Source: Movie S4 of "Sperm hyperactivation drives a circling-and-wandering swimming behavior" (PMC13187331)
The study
The authors film cryopreserved, thawed bull sperm in shallow microfluidic chambers (30 µm high, 38 °C), in plain buffer or a mucus-like polymer fluid, with or without caffeine, which induces hyperactivation (strongly asymmetric flagellar beating). They ask how sperm swim and how they interact with walls and pillars.

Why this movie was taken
It belongs to the tests of sperm at a concave boundary, the sidewall of a circular chamber (radius 600 µm). The sperm is in TALP, a Newtonian buffer, with 6.0 mM caffeine and no polymer. Phase contrast, 10× objective, no fluorescent marker; recorded at 15 frames per second. Single panel, no clock or scale bar. The curved line at the right is the sidewall. The coloured trace is an added overlay, present in both the first and last frames; its colour code is not stated for this movie (possibly time). The white word and arrow are author annotations. Round dots are likely egg yolk extender particles.

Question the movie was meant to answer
How does a caffeine-treated sperm move when it is near the curved sidewall?

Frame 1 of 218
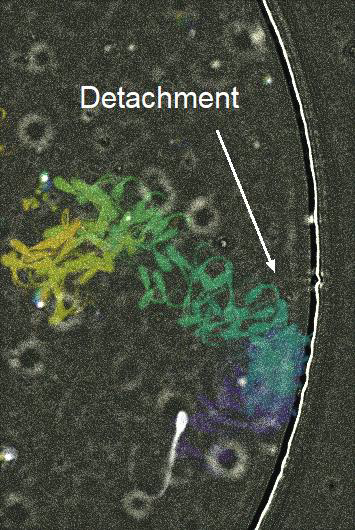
The system is a single bull sperm: a flat, paddle-shaped head carrying the DNA, pushed by a flagellum whose axonemal dyneins burn ATP to slide microtubules and send bends toward the tip. In other work, sperm with a nearly symmetric beat swim progressively, gather at surfaces and follow them. Caffeine inhibits phosphodiesterase, raising cAMP, and it can also raise flagellar calcium. Calcium biases the dynein-driven bending to one side, giving the deep, asymmetric beat of hyperactivation. The experiment asks whether a cell beating this way still follows a concave wall, in a buffer that adds no elastic resistance.

The sperm is now in open fluid, roughly one cell length from the sidewall, so it is not touching it. Its flagellum is nearly straight behind the head and hooks sharply toward the tip, as if caught mid-beat; one frame cannot show whether the beat is asymmetric. The overlaid trace, already complete, has one end beside this cell, so the sperm probably starts there, reaches the wall, lingers where the outlines pile up densely, and then leaves into the chamber where the authors mark detachment. The broad, looping outlines suggest vigorous reorientation rather than straight swimming, but the movie has yet to show any of this.

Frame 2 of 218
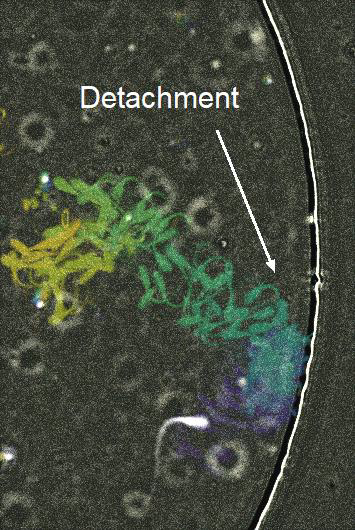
The flagellum has thrown a deep bend in its proximal part. Within a single frame interval, about 67 ms, the head swings roughly 80° to point toward the sidewall, while the more distal flagellum still trails in nearly its old direction. At this scale viscosity dominates and inertia is negligible, so the head yaws because dynein-driven sliding bends the proximal flagellum and the drag torques on head and tail must balance. The stroke therefore goes largely into turning, with only a small shift of the head toward the wall, which it has not reached.

The new bend curves opposite to the distal hook of frame 1, where the faint end of the flagellum curled back toward the head. The cell was therefore already passing one deep bend off its tip as it built another of the other sense near the head. Such large bends fit caffeine-induced hyperactivation, but they do not yet show a one-sided beat, and sampling at 15 frames per second may miss parts of the cycle.

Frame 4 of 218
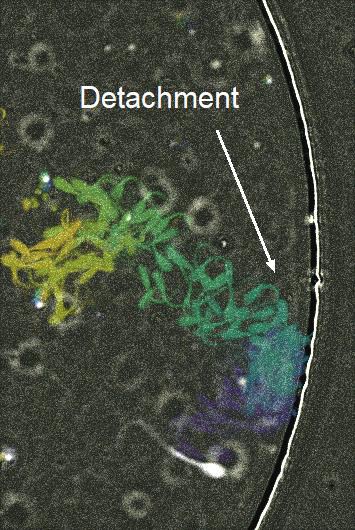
The flagellum carries one deep bend from near the head toward the tip. The bend first deepens until the cell folds into a U, with the head pointing back alongside its own tail. Over the next 67 ms the region behind the head straightens, and a bend of the same sense now lies far down the flagellum. Dynein-driven sliding probably builds the bend near the head and passes it toward the tip. The head turns about 90° as the bend deepens, then swings back most of the way, so it ends tilted from its earlier heading and about a third of a cell length from where it started, still half a cell length short of the wall.

Only half a cycle is sampled here. The proximal tail has merely straightened, with a slight curve of the other sense, and the deep opposite bend that was leaving the tip in frame 1 shows that the cell can bend strongly the other way. The large amplitude fits the expected effect of caffeine, but this half-stroke cannot tell whether the beat is asymmetric.

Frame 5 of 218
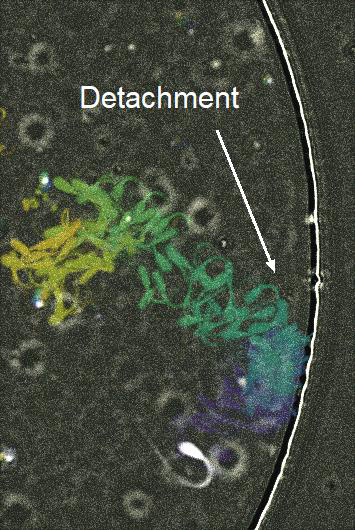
The flagellum bends deeply again and folds the cell into a hook, so the head, which pointed toward the sidewall, now faces back into the chamber beside its own tail. That is a near-reversal of roughly 170° within about 67 ms. The distal flagellum keeps nearly its old direction, so dynein-driven bending is concentrated in the proximal half, and drag balance turns the small head much more than the long tail. The head swings back about a fifth of a cell length and the wall remains untouched, so this stroke again yields turning rather than approach.

This fold curves opposite to the U that has just travelled down the flagellum and is about as deep. The cell therefore bends strongly both ways, high in amplitude but with no clear preferred side in this first cycle. A roll of the cell about its long axis between folds could also flip the apparent side of a one-sided beat, and 15 frames per second cannot settle it.

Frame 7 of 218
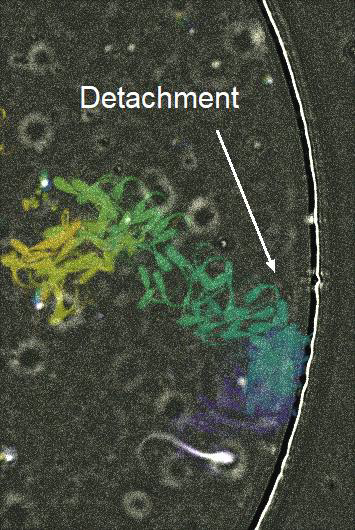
The flagellum now bends the other way, so the cell unfolds from its hook and ends facing the sidewall. In the first 67 ms the tight fold opens and a roughly right-angled bend of opposite sense appears behind the head, which swings about 130° toward the wall. In the next 67 ms that bend seems to have reached the distal flagellum, while a shallow bend of the other sense lies nearer the head. This is what base-to-tip propagation would produce as dynein activity switches between opposite sides of the axoneme. The head, barely turning now, finishes about a quarter of a cell length closer to the wall, which it still has not touched.

The cell is again seen bending strongly both ways. This counter-bend is shallower than the fold before it, but the U of the previous cycle had the same sense as the counter-bend and was nearly as deep as that fold, so the difference may only reflect which moments of the beat were caught. Rolling could also distort the comparison, and asymmetry remains open.

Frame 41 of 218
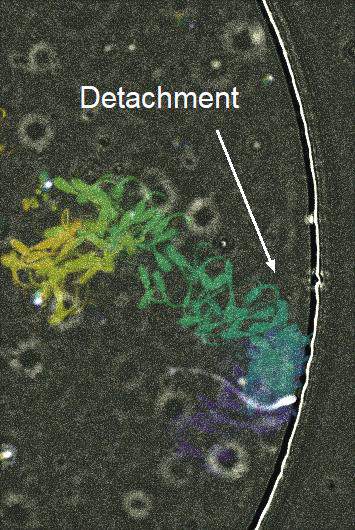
The sperm has reached the sidewall and is drifting only slowly along it. Its head first came up to the wall about 0.4 s after the last note, and by now, 2.3 s after it, the cell has moved a net two-thirds of a cell length, first inward to the wall and then along it. In the latest strokes the head touches or nearly touches, folds back toward the chamber, swings to face the wall again, folds the other way and returns to almost the same pose about 0.27 s later. The brief withdrawals argue against a stuck head. More likely, average thrust pushes the cell into the wall, while large proximal bends turn the head too far and too often for it to align along the surface, as bull sperm that follow boundaries do in other work (PMC4876399).

The deep folds are equally frequent on the two sides, about 150° one way and 140° the other. The head sometimes loses its solid look and shows a dark centre, once in open fluid before any contact, so the cell probably rolls or tilts. Rolling could make an asymmetric bend alternate sides (PMC4354980, mouse sperm), and the apparent rhythm may be aliased at 15 frames per second.

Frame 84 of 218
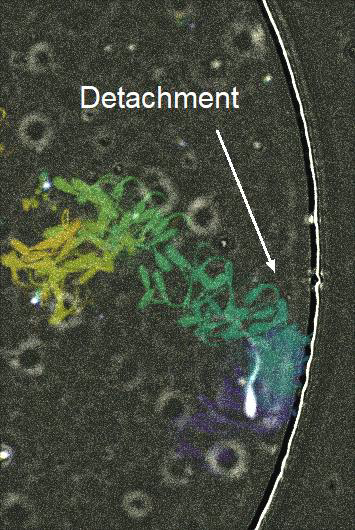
The sperm is still confined beside the sidewall without following it. About 2.9 s and many beats later, it occupies the same patch, roughly one cell length wide, so vigorous beating yields little net travel. This supports my first guess that the dense outlines mark a stay at the wall; detachment has not yet happened.

Proximal bending still does most of the steering. A deep U-fold turns the head back alongside the tail, and within 67 ms that bend lies far down the flagellum. The head then swings to the wall, touching or nearly touching it, before a hairpin of opposite sense points it into the chamber. As this second fold also moves tipward, the head ends roughly parallel to the wall, about a third of a cell length away. Such swings probably prevent stable alignment.

Deep folds on both sides again leave asymmetry unproven. The head's brief change to a dark-centred outline at the wall suggests rolling or out-of-plane tilt, though wall optics could contribute.

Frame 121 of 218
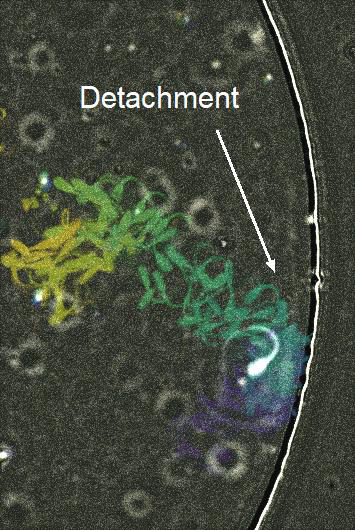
The sperm still lingers at the sidewall, neither following it steadily nor leaving. After another 2.5 s it occupies nearly the same patch, displaced along the wall by only about a tenth of a cell length toward the marked detachment site. The head points at the wall and appears to touch it, a proximal fold swings it back into the chamber, the flagellum straightens and drives it to the wall again, then an opposite fold turns it away. A near-repeat within about 0.33 s shows that wall contact does not trap the head.

The fold that now ends with the head facing the chamber exceeds a U-turn, deeper than the opposite hook two frames earlier. Over the whole interval, though, deep folds occur about equally often on the two sides, with those of the present sense only modestly deeper (median about 130° against 110°). Any asymmetry is therefore small as sampled, and rolling and sparse sampling could hide or mimic it. Release probably requires such turns to shift the average thrust direction away from the wall; that has not clearly happened yet.

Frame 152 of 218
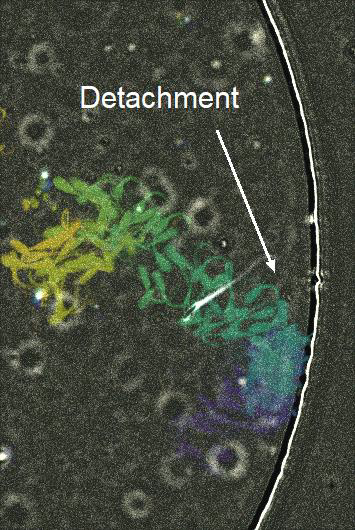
The sperm leaves the sidewall. The head last comes up to the wall about 0.9 s into this interval. Over the following half second, two folds of the same sense turn it into the chamber; after the second, the flagellum straightens with the head leading away from the wall. An opposite fold soon faces the cell toward the wall again, but it now stops about a third of a cell length short and turns away once more. The body retreats at about 0.4 cell lengths per second, against hardly any net movement while it lingered. Now the head is about 0.8 cell length from the wall. Particles around it stay put, so its own beating, not flow, moved it.

The beat does not visibly change character. Deep folds still alternate, and the same two turns seen at the wall now happen to redirect thrust away from it. In the latest strokes the head swings between the two directions roughly along the wall, passing through chamber-facing headings. The head twice looks thin and dark-centred away from the wall, with the flagellum nearly straight, as expected if the cell rolls so that its beat is seen edge-on. Rolling could flip the apparent side of an asymmetric beat.

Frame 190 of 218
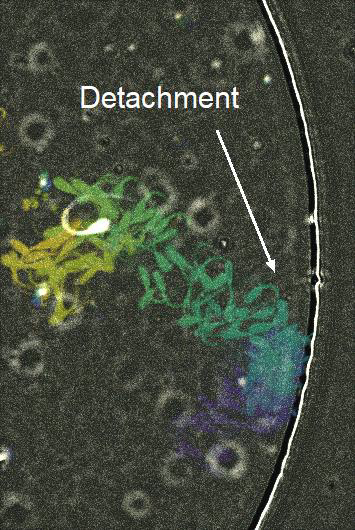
The sperm has escaped the sidewall: over about 2.5 s it moved roughly one more cell length into the chamber, fastest in the first second (about 0.65 cell lengths per second) and more slowly after, and its head is now about one and a half cell lengths from the surface. Nearby particles stayed put, so this is again self-propulsion.

The beat is still vigorous, with a U-fold followed by straightening and then an opposite fold slightly beyond a U-turn. The head swings from chamber-facing to wall-facing and back, now facing the wall again, yet the cell travels little over the latest 0.4 s. A wall-facing head does not by itself bring the cell back, so thrust averaged over many beats probably sets the drift. The same large turns occur far from the wall, so contact is not needed to provoke them.

Deep folds are equally frequent on both sides, and the head repeatedly turns thin and dark-centred while the flagellum looks nearly straight, which leaves fixed asymmetry unproven and rolling likely. In the oviduct, other work links hyperactivation to release from the epithelium; here a bare wall shows only a mechanical parallel.

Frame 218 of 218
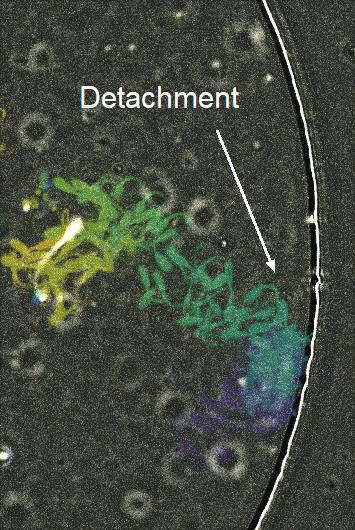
The sperm stays free of the sidewall, alternating deep overturns with brief straightening. Over about 1.9 s its body has shifted a little under half a cell length, and its head ends about one and three-quarter cell lengths from the wall.

The latest stretch shows how turning cancels. From a nearly straight pose, a proximal fold swings the head back into the chamber. That bend appears to move tipward as the tail straightens, then an opposite fold turns the head toward the wall, and the cell regains almost its starting pose after 0.4 s. Dynein activity probably alternates across the axoneme, so successive turns largely undo each other and leave a slow, wandering drift. Just before the first fold the head again looks thin and dark-centred, so rolling remains likely and asymmetry unproven.

A loose particle beside the cell is displaced as the beating flagellum sweeps close to it, so the cell stirs the fluid around it; particles farther away barely move, which argues against a current carrying the cell. Overall, this cell lingers at the wall with little travel along it and then leaves.

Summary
A bull sperm swims as dynein-driven sliding bends its flagellum and viscous drag turns those bends into thrust and head rotation. This caffeine-treated cell bends so deeply near the head that single strokes nearly reverse its heading within about 67 ms (frames 4-5, 0.2-0.3 s), and opposite bends largely undo each turn. Its slow net drift brought its head to the sidewall by about frame 13 (0.8 s).

It then shifted about half a cell length along the wall up to roughly frame 50 (3.3 s), and stayed in one patch for about 5 s, its head repeatedly touching or nearly touching the wall and swinging away. The last close approach is at frame 134 (8.9 s). Two folds of the same sense (frames 135 and 138) then turned it into the chamber, and by frame 152 (10.1 s) its head was about 0.8 cell length from the wall. At frame 218 (14.5 s) it was about one and three-quarter cell lengths away, still folding both ways. Caffeine probably caused this beat, but no untreated cell is shown here.

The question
Near the curved sidewall, this sperm lingers for about 8 s, strikes repeatedly, turns and leaves; it drifts along the wall only briefly and does not follow it steadily. Frames 41, 84 and 121 show it in nearly the same patch, frames 134-147 show the departure, and frames 152-218 show it wandering in the chamber without returning. Probably the large turns prevent stable alignment until averaged thrust points away.

For this cell the answer is clear. For the wider question it is partial: one cell, no caffeine-free or polymer comparison in this movie, and 15 frames per second cannot prove beat asymmetry. In the paper's Movie S2, another wandering sperm in the same medium leaves the wall, returns and then drifts slowly along it, so lingering and leaving may not be the only outcome. Flow is unlikely to have carried this cell: distant loose particles moved about 0.1 cell length in 13 s, while the cell left at 0.4-0.65 cell lengths per second.

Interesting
1. Escape follows a long stay with many contacts, though similar overturns occur throughout, and the fold bias around release (frames 128-147) is no larger than chance ordering of the same folds would give. Release may be a chance event, when several turns happen to leave thrust pointing away, rather than a change in beating. Confidence is low to moderate with one event. Residence times from many cells, compared with beat shape before release, would test this; random release at a constant rate predicts an exponential distribution.

2. The head turns thin or dark-centred in a number of frames, many in open fluid (frames 10, 143, 152, 161, 185, 213), and nearly always when the flagellum looks almost straight. That fits a cell rolling so that its beat plane is briefly seen edge-on, between folds that appear on opposite sides. In mouse sperm, rolling in step with the beat lets an asymmetric beat give a straight average path (PMC4354980); here it could make a one-sided beat appear to alternate, and could produce wandering instead of circles. Confidence is moderate for rolling or tilting, low for its effect. Imaging at several hundred frames per second, with head orientation tracked, would test it.

3. After release the cell drifts about 1.2 cell lengths from frame 152 to 218, fastest in the first second, despite repeated reversals. A small mean thrust probably persists beneath cancelling turns, whereas at the wall the same beat gave almost no net travel. Confidence is moderate that this is self-propulsion, low for why its speed varies. Free tracer beads and beat-averaged swimming models would separate thrust, wall effects and any flow.

